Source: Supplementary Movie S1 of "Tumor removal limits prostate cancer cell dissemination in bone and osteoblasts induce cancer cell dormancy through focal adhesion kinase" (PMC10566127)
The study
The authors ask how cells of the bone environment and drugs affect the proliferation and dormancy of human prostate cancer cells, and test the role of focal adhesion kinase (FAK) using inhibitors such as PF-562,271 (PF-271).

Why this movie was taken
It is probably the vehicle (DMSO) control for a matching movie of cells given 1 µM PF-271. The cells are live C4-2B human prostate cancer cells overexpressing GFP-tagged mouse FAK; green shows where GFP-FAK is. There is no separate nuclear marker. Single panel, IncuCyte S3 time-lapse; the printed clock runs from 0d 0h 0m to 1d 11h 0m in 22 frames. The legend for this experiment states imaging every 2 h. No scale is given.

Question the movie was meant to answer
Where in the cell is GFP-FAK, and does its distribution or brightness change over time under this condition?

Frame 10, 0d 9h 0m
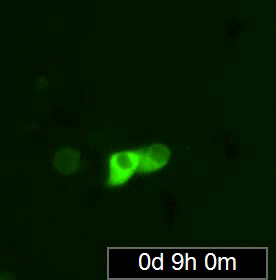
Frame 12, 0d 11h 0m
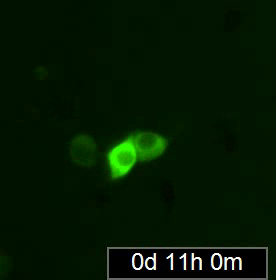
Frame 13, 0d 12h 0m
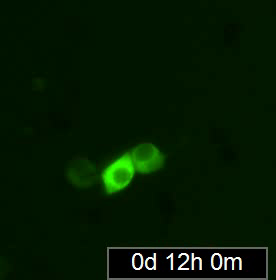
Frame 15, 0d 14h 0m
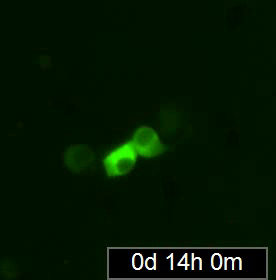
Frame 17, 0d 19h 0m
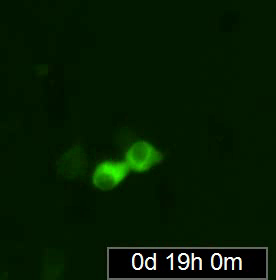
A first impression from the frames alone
GFP-FAK loss per frame is greater when frames are sparse, coinciding with elongation. Seen: the notes put the pair's summed signal down by about half from 8 h to 1d 3h, with about a third of the 19 h signal lost by 1d 3h. So roughly a quarter goes over the eight shown time points after 8 h, and about a third over only two after 19 h. The partner then plateaus from 1d 7h to 1d 11h. Known: bleaching follows accumulated light dose. Inference: if the shown frames were the only exposures, the later loss is too large per exposure for simple bleaching. It coincides with the change to long, crawling shapes, so reduced GFP-FAK expression, faster turnover or shedding during elongation is possible. Unseen exposures, early saturation and defocus remain alternatives.

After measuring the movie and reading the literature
Faster GFP-FAK fading is mostly frame spacing
Two touching prostate cancer cells carrying glowing FAK lose more light per picture late in the movie, but those pictures are four times further apart and one steady loss per hour fits almost as well; one cell in another movie faded as fast while staying round, so a change of shape is not required.

What could not be tested comes first. Neither the exposure log nor a second, stable fluorophore is available, so the cause of the dimming is inference.

The first reader's numbers hold for the one pair of cells. Summed GFP-FAK signal fell 50% from 8 to 27 h; 26% went between 8 and 19 h, and 32% of the 19 h signal by 27 h. Simulated stretching or blurring costs only a few per cent.

The contrast is mostly a matter of the clock. Frames are hourly to 15 h and four-hourly afterwards. Loss per frame rises about five-fold; loss per hour is 0.047 from 2 to 9 h, 0.023 from 9 to 19 h and 0.049 from 19 to 27 h. The early figure is an underestimate because of saturation. A constant rate per hour fits to 4.6% and clearly beats a constant rate per frame. Against my reading, a per-frame rate that steps up at 19 h fits as well. The reader was therefore right that equal bleaching at each shown exposure fails, but the step is not needed. Hidden exposures remain possible, since the legend says every 2 h.

Bleaching is not everything in these cells. In Movie S3 one cell that stayed round fell at 0.052 per hour from 16 to 24 h, unsaturated and evenly imaged, then brightened by about a third by 30 h. Inference: GFP-FAK amount drifts in single cells of this lentiviral population. This is one cell in another experiment.

The elongation link is mixed. Of three elongation events measured, two show loss: the S1 pair, and the S3 upper-left daughters, which fell about a fifth to a quarter while spreading after a division. The S5 cell elongated with no measured loss, although falling saturation flatters it. Loss also happens without elongation: the S3 round cell, and the compact right-hand S1 cell between 3 and 9 h. The surviving S1 cell lost only 6% while elongating further. So elongation is not required, and whether it contributes is undecided. S2 shares the clock and its bright cells changed little from 19 to 27 h, but edge clipping and saturation make this weak.

The paper uses these movies for nuclear FAK. Fig. 6B shows dimmer, longer vehicle cells at 24 h without comment, and a long PF cell that is still bright. Supplement text and Figs S9-S10 add no intensity data. Light-driven GFP loss is familiar. The lesson is practical: brightness here should not be read as FAK regulation.

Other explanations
1. Equal bleaching at each shown exposure only: about 2%; rejected by a check. 2. Bleaching with hidden exposures (legend says every 2 h) as the main cause: about 20%. It also predicts a constant rate per hour and cannot be excluded for S1. Weak contrary evidence: on the same clock in S2 an edge-clipped bright cell read 128k, 118k, 124k at 19, 23, 27 h and another 102k to 94k from 23 to 27 h, both partly saturated and in drug. 3. Elongation-linked loss, turnover or shedding: about 12%. For: 2 of 3 elongation events show loss (S1 19-27 h, 32%; S3 daughters 12-22 h, about 20-25%, a check, with division as a confounder). Against: S5 cell went from aspect ratio 1.1 to 2.4 while signal rose 146k to 200k, 0-12 h (saturation fell from 377 to 183 pixels, which inflates the rise); S3 round cell lost 34% in 8 h without elongating; S1 partner slowed while elongating further. 4. Focus or display scaling as the main cause: about 3%; blur costs 2-4% and background stays 21-24 from 15 to 35 h apart from small steps. 5. Dilution by division: no division of the S1 pair seen from 0 to 27 h.

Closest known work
Nearest opened: PMC3528736 (passages): EGFP bleaches faster with riboflavin and pyridoxal in medium. Same: loss of GFP light in live cells. Differs: strong deliberate light, no FAK, no shape change, no frame-spacing issue. PMC9163754 (passages): PF-271, nuclear FAK and CDK4/6 stability; GFP-FAK used for binding, not followed over time in the passages read. Abstracts only: PMC7871415 (time-lapse decay needs correction), PMC545601 (GFP-fusion loss as a read of turnover), PMC5092051 (ubiquitin system and focal adhesions). What is left as new: nothing established; only an untested coincidence of loss and elongation in 2 of 3 events. Nine title-and-abstract searches found no report of total GFP-FAK loss on elongation.

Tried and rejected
Per-cell watershed failed at 7-14 h and 31-35 h. Debris as a bleaching standard lost track at 19-23 h; dark background marks are not a GFP standard. Thresholds 35-50 split the pair at 23-27 h. Gradient sharpness used a mask covering one cell at 23 h and is not relied on. Whole-field sums include new bright cells at 31 h. S4 and S6 tracks lost identity or were saturated. My earlier statement that elongation shows no link was too strong and is withdrawn: the S3 daughters count for it.

